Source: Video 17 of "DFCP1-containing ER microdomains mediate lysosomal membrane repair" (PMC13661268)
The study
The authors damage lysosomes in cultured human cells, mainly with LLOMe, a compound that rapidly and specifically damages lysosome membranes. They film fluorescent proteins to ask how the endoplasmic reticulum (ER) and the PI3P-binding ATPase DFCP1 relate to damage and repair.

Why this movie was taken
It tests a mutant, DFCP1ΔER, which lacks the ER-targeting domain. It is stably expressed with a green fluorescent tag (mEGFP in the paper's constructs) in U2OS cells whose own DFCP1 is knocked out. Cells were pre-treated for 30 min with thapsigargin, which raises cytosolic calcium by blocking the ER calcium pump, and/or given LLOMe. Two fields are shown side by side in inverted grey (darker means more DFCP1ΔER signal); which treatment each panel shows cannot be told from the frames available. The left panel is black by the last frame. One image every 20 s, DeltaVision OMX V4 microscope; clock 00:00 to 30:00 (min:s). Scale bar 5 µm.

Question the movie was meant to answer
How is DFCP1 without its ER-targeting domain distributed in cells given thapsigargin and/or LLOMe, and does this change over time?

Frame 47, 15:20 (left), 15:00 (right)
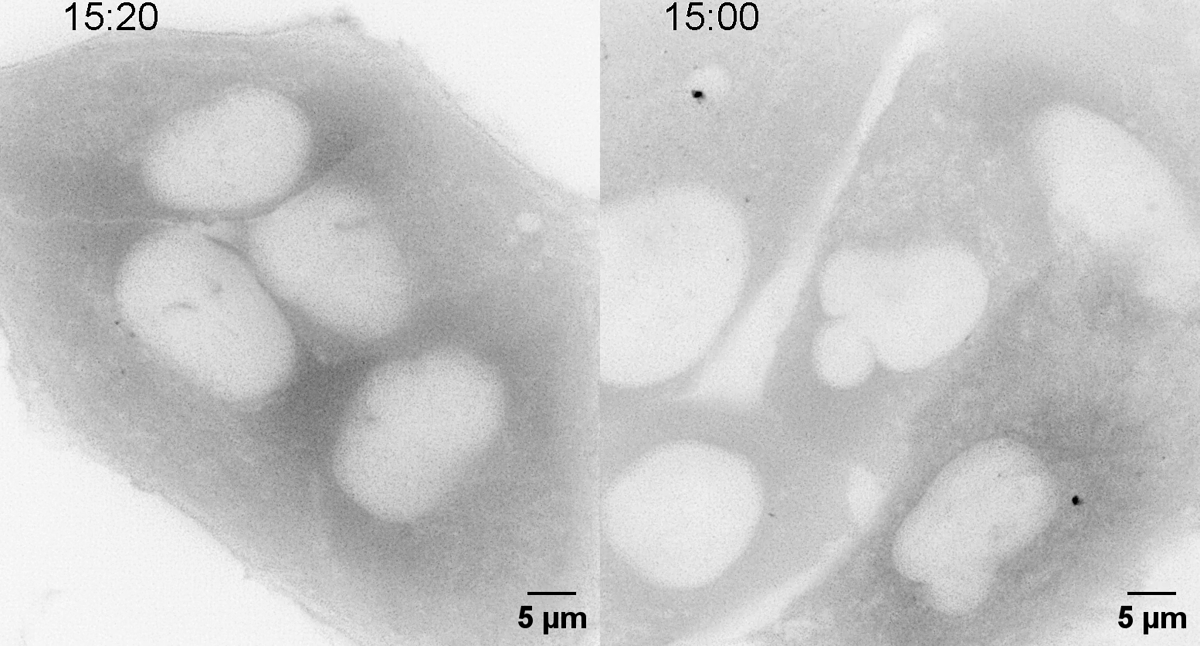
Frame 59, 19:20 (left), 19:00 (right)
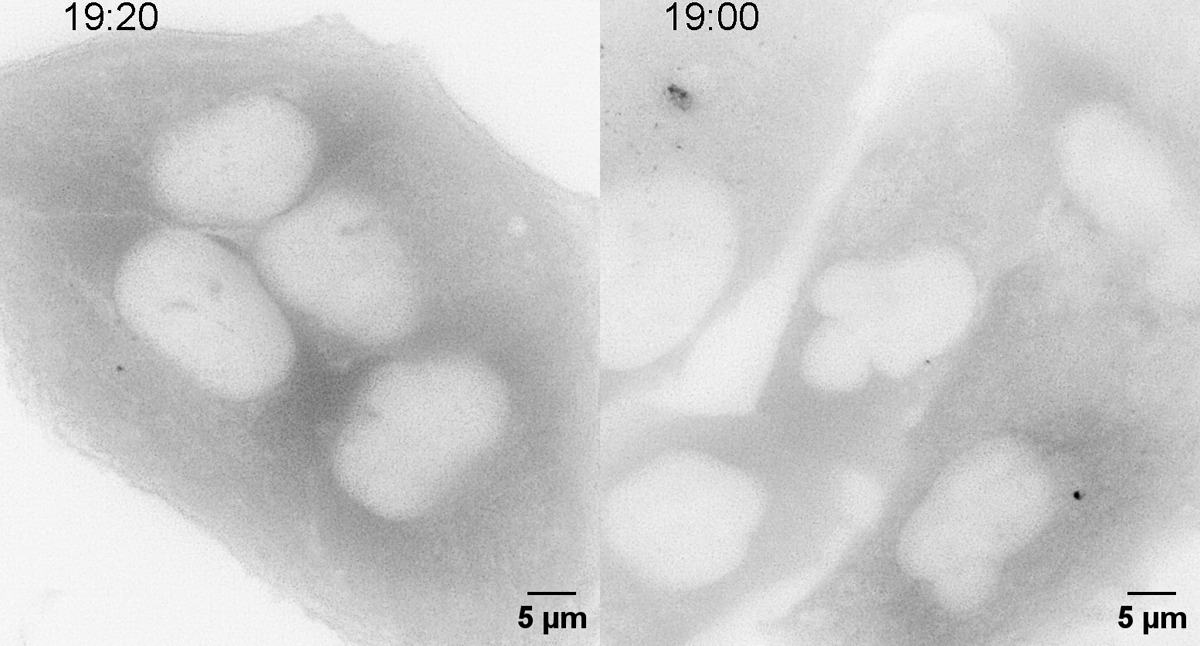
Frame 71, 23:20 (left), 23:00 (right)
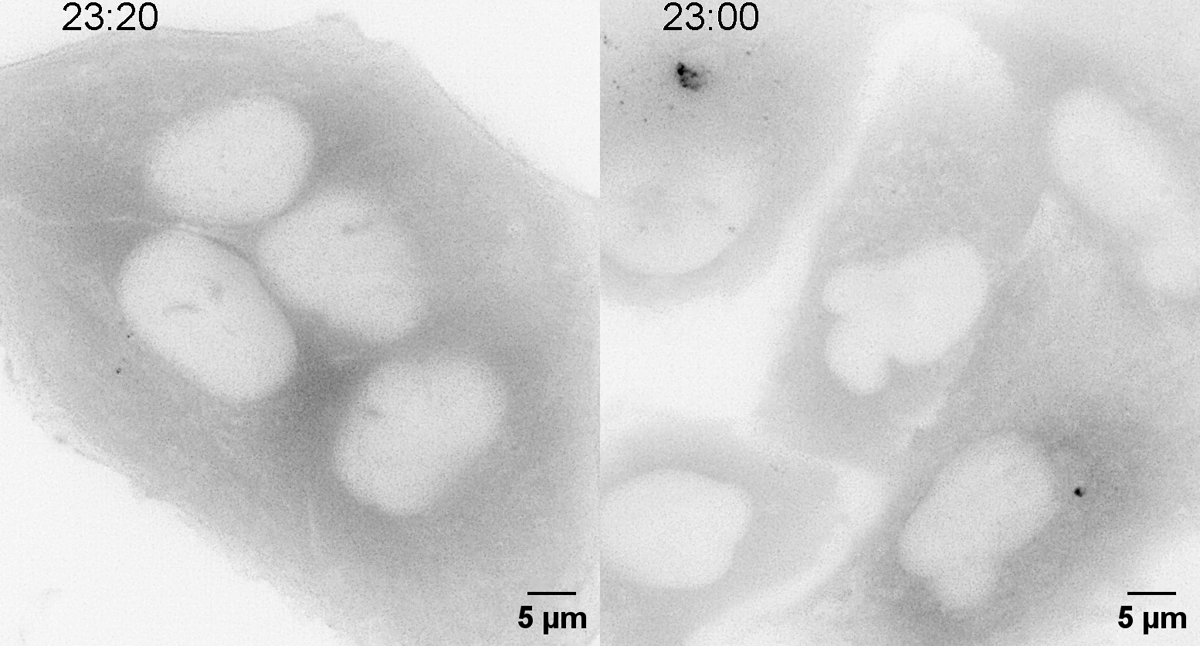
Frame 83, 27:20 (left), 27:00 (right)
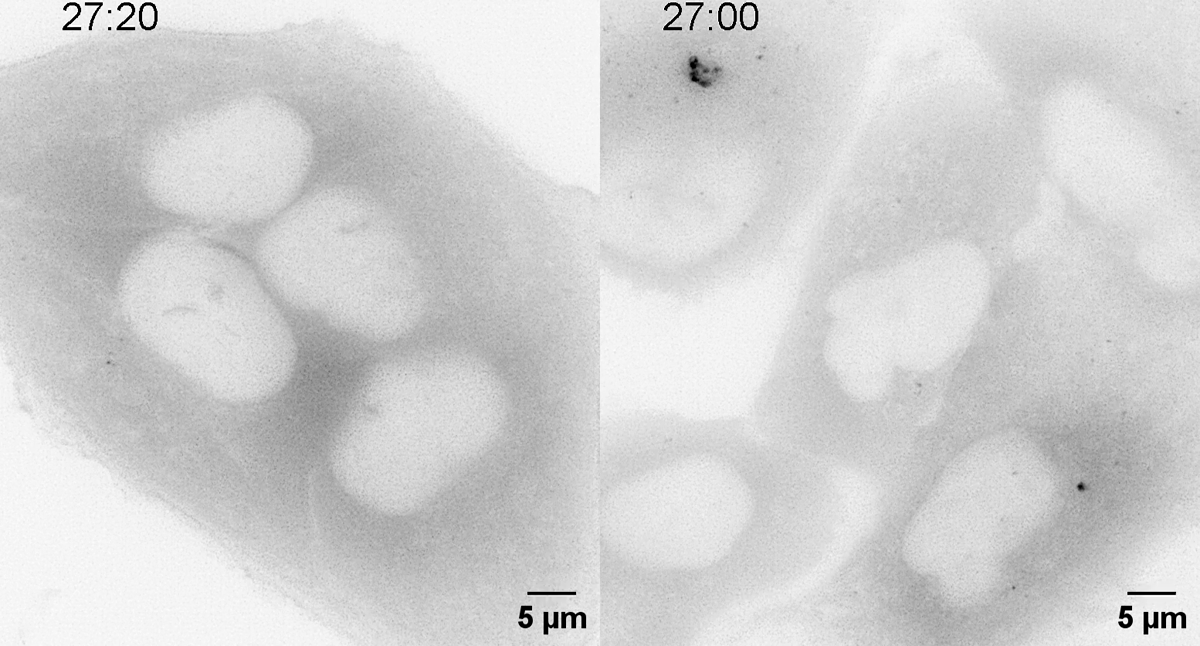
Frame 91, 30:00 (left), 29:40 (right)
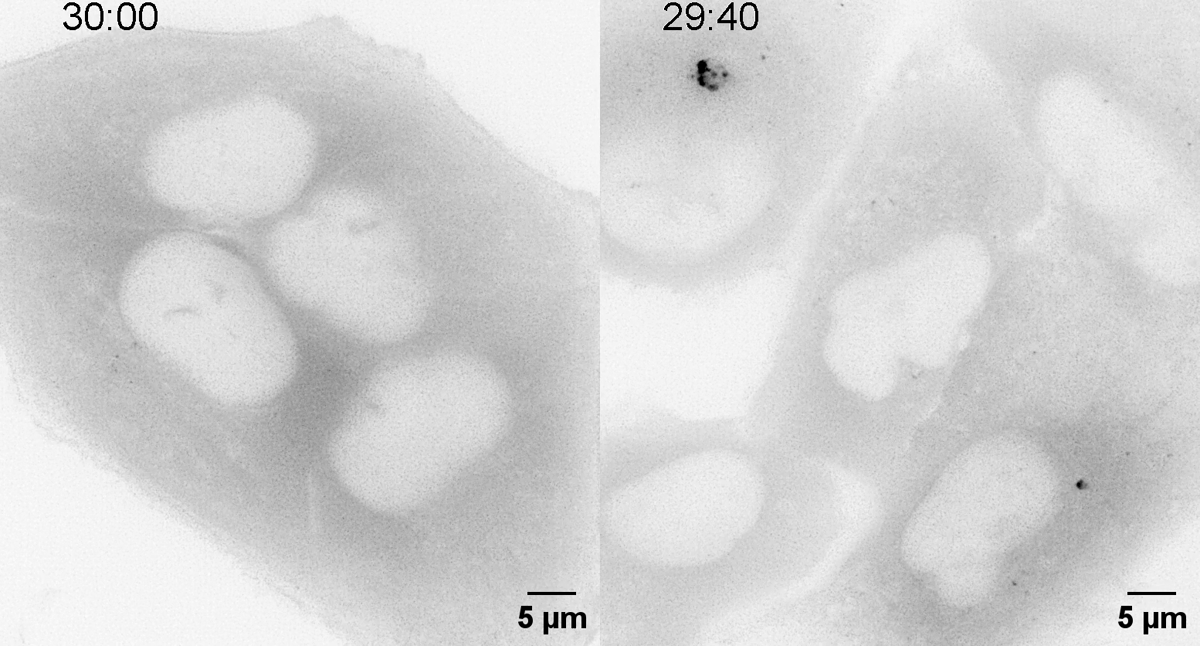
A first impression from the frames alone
One pale body becomes the seed of a growing, multi-punctate DFCP1ΔER patch while its own contrast is lost. Seen: the pale body is present from the start. A punctum is seen on its rim at 14:20 (absent at 14:00 in the notes) and becomes a cluster of about 15 µm² by 27:00, with dense puncta around a softer centre. The pale body shrinks, greys and is no longer distinct by about 20:00. The patch starts before the strong cell retraction, so cell thickening alone cannot explain its onset. Inference: a single organelle loses integrity (ruptured micronucleus, damaged vacuole or giant endolysosome) and draws PI3P-bearing membranes, or lets the soluble protein in and concentrate. This would be a rare single-organelle response by an ER-uncoupled DFCP1, not the general lysosomal response. Seeding of an aggregate at that surface is not excluded.

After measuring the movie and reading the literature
Repair protein mutant gathers where one pale body fades
In one drug-treated cell, a pale nucleus-like round body fades over about five minutes while a mutant of the repair protein DFCP1, reported to form no spots, builds a bright lasting patch that starts within the body's outline.

Untested first: nothing in this one-channel, single-plane movie marks DNA, lamina, lysosomes or PI3P, and there is one event in one cell. Identity, rupture and drug causation cannot be settled here.

The movie asks whether DFCP1 without its ER-targeting domain still responds to calcium stress and lysosome damage. The paper says it forms no foci. In the right field, thapsigargin plus LLOMe by inference from the on-screen card, one cell differs.

It contains a pale round body about 4.7 µm across, present before LLOMe, which excludes the mutant about 80% as deeply as the main nucleus. It is stable for some 13 minutes. At 14:20 a punctum appears inside its outline, near the lower-left edge; 20 seconds earlier there is none. It grows into a multi-punctate patch of 13 µm² by 27:00. Meanwhile the body shrinks and its exclusion falls from 0.78 to 0.42 of the nuclear value between 13:20 and 19:20, with nuclear contrast steady. That rules out bleaching and display scaling. Masking by the punctum explains about half of the first shrinkage but not the later loss. Slight fading precedes the punctum. Strong retraction comes about five minutes later.

Several measurements pull the other way. The nuclear edge is blurrier than earlier and the patch dims briefly at frame 59, so some focus change is present. The patch later lies beside the fading remnant, partly outside the old outline: the body fades next to a patch, rather than visibly turning into one. A lasting bright spot in another cell forms with no pale body. One other detached pale body, in Video 14, gains no patch.

The simplest reading is a micronucleus losing its barrier and being decorated at several sites (0.45). A damaged vacuole, a seeded aggregate, or overlap with focus change remain live.

Two facts lower the surprise. The mutant is not wholly inert: faint puncta and small rings appear in the ΔER panel of Video 14 after about ten minutes on its clock and largely fade, and small puncta rise in the present cell too. And full-length DFCP1 was already shown as omegasome rings on a micronucleus. What remains new, in what I read, is the live order of events with the ER-targeting domain deleted, in one cell. The plots in Figs 3i and 4g could not be viewed because no figure files were supplied. A DNA dye, lamin B1 or cGAS, a PI3P probe, a FYVE mutant and z-stacks would decide.

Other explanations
1. Large vacuole or endolysosome losing integrity and drawing the FYVE domains (0.2). For: LLOMe present; ΔER forms small rings in Video 14. Against: the body predates LLOMe, survives about 11 min of it, and is excluded nearly like the nucleus. Untested: LAMP1, galectin-3.

2. Aggregate or condensation of soluble DFCP1ΔER, perhaps seeded on exposed material (0.15). For: very bright, lasting, growing; a separate lasting spot in the lower-right cell. Against: multi-punctate, changing texture. Could co-exist with rupture. Untested: FRAP, FYVE mutant.

3. Chance overlap and/or focus change (0.13). For: single plane, blurrier nuclear edge, patch dimming at frame 59, patch drifting outside the outline. Against: the outline is about 4.5% of the visible cell area (rough); fading and patch begin within about 1-2 min; nuclear contrast steady. Untested: z-stack.

4. Cell sickness or thickening as sole cause (0.05). Strong retraction begins near frame 60, 5 min after onset, but small puncta rise in this cell only among three sampled, so sickness as a trigger is open.

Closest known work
PMC10329651 (passages opened; Nat Commun 2023) is nearest: DFCP1 localises to a subset of micronuclei with p62; endogenous GFP-DFCP1 forms omegasome rings on a micronucleus (Fig. 5h); DFCP1-KO U2OS have over twofold more micronuclei. Same: protein and multi-site decoration (if this body is a micronucleus). Different: fixed cells, full-length protein, no LLOMe in that experiment. Left as new: the live order of fading and patch, in one cell, with the ER-targeting domain deleted.
PMC13661268 (passages opened): source paper; full-length foci after LLOMe, ΔER said to have none.
PMC8080619 (passages opened): review of micronucleus rupture, described as frequent and irreversible; no DFCP1 in the passages seen.
PMC6465242, PMC3967805, PMC11445188 (abstract openings only): ESCRT-III in ruptured micronuclei; micronuclei surrounded by lysosomes and autophagosomes; imaging early rupture. No DFCP1 in the openings shown.

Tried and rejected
Bleaching and display scaling: the same cell's nucleus keeps its contrast. Spliced or repeated frames: only the LLOMe card stands out. Masking of the body by the punctum: about half of the first drop, less than the later loss. Repeat in Video 23: a dense DFCP1 cluster under Torin1 + LLOMe is separate omegasome-like profiles with no pale body, so not a repeat. Attached nuclear lobe in the middle cell: no lasting patch. Small pale spots in the thapsigargin-alone panel: no patch. Fixed-threshold puncta counts: dominated by noise that falls with bleaching, replaced by noise-scaled counts. Video 14 counts are also noisy (bright-spot controls 2-22), so the claim of ΔER foci there rests on the images. Focus change was not fully rejected and stays as a rival.

